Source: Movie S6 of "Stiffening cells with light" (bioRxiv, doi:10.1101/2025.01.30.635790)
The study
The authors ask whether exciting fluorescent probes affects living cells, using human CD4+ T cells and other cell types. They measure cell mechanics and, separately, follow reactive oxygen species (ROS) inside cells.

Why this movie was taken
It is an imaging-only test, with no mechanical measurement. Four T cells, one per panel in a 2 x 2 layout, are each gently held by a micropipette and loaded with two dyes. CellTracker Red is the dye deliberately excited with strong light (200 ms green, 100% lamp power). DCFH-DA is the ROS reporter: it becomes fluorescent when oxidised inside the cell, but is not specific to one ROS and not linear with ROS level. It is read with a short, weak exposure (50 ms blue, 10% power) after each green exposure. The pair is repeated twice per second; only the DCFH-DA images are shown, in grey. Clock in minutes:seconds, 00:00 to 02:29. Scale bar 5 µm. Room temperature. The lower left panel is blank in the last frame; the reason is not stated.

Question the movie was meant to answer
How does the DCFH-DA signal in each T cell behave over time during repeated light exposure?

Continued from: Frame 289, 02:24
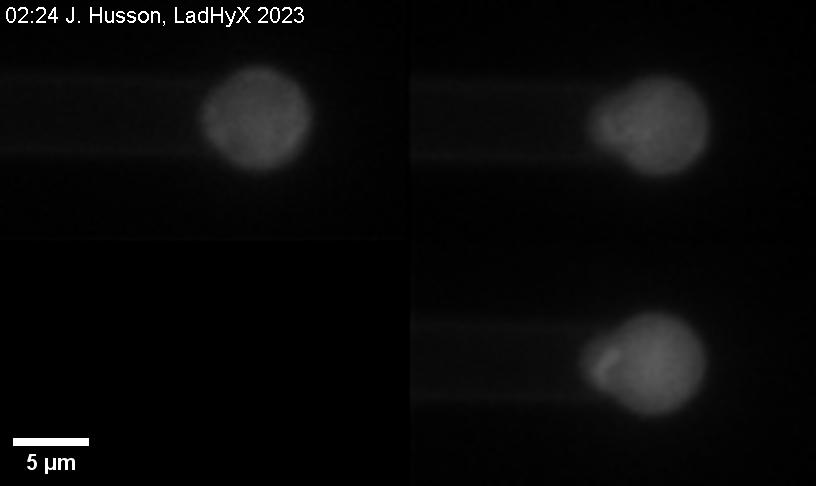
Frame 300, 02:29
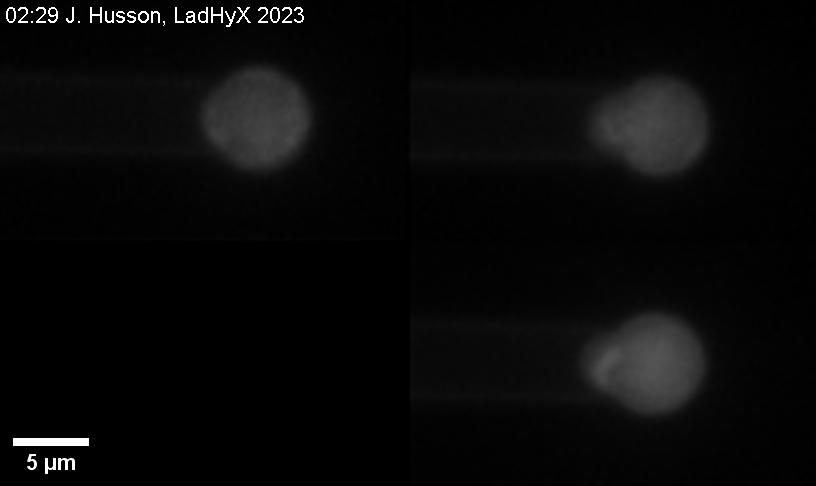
The three remaining T cells end the recording still losing DCF, about 6-7% each over five seconds and 11 more doses. The lower right strand stays in place and all outlines and lobes hold, so bleaching or export continues without visible membrane failure.

Across nearly 300 doses, DCF rose from the first dose in all four cells, accelerated in each at a different moment, then fell. The lower left went highest, at least 13 times its start; the other three reached nearly equal peaks, 8 to 11 times theirs. The three still visible end at 36-46% of peak, about three to five times their starting levels. Excited CellTracker Red is the probable driver, since companion cells with both dyes showed no rise before green light began. The fall is better explained by dye loss outpacing a dwindling supply of new DCF than by ROS clearance, though lower ROS production remains possible. Separating these would need cells without CellTracker Red and cells kept dark between readings.

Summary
Human CD4+ T cells trap DCFH, which becomes fluorescent DCF when oxidants escape thiols and antioxidant enzymes. Excited CellTracker Red is the probable oxidant source, passing energy or electrons to oxygen. All four cells start dim, and DCF climbs from the first dose, roughly doubling between 00:01 and 00:05, then easing. Each cell then accelerates in turn: the upper left mildly at about 00:18, the lower left at 00:26, the upper right at 00:32 and the lower right at 00:39. Peaks follow at about 00:42 (lower left), 00:44 (upper left), 00:52 (upper right) and 01:00 (lower right). The lower left rises at least 13-fold; the other three reach nearly equal peaks, 8- to 11-fold. All then fade smoothly by about 1% per second. The lower left recording goes blank at 02:05, probably because it ended; the others finish at 36-46% of peak, still above their starts. The fall probably reflects bleaching, perhaps with export, outpacing new DCF as DCFH or CellTracker Red runs down, rather than recovery. All visible cells keep their outlines and dye, so membrane failure is not seen, though subtler damage could be missed.

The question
The DCFH-DA signal rises at once, speeds up for some seconds at a cell-specific time, peaks and then falls in every T cell. Frames 00:00, 00:11 and 00:37 show the rise, strongest in the lower left cell; 00:56 shows the lower right catching up with the upper cells; 01:47 and 02:29 show the decline. The movie answers clearly for signal behaviour up to 02:04 in the lower left cell and to the end in the others. It answers only partly for ROS: DCF reports accumulated oxidation minus loss, and no CellTracker-free control is shown. A companion recording with the same dyes helps: its signal stays flat before green light and jumps after the first green exposure.

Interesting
First, every T cell shows a second, faster phase of DCF gain under unchanged light, mild in the upper left and about a doubling of rate in the others. Glutathione or enzyme defences may run low, or damaged organelles may release catalysts such as cytochrome c, or release DCF from acidic lysosomes where it is dim. The acceleration is clear, its cause uncertain. Depleting glutathione, marking lysosomes and mitochondria, and measuring both dyes per cell would test what sets the moment.

Second, bright pipette-side structures and edge spots dominate early (00:11), then lose contrast as the body fills with DCF. In the two lower cells this is fastest around the burst; in the upper cells it is more gradual and starts earlier. Organelles could oxidise or hold probe first and then release it; local bleaching or simple masking could look similar. I am confident of the contrast loss, not of release. Organelle markers, targeted ROS sensors and confocal imaging would help.

Third, three cells show a pipette-side lobe, with a bright structure at its base, whose size stays steady. It is probably a short cap of cytoplasm drawn in by holding suction, as companion transmitted-light recordings show in held T cells before excitation; a retained uropod-like pole with clustered organelles could also sit there. Imaging centrosome and nucleus before and during holding, at varied pressure, would distinguish them.

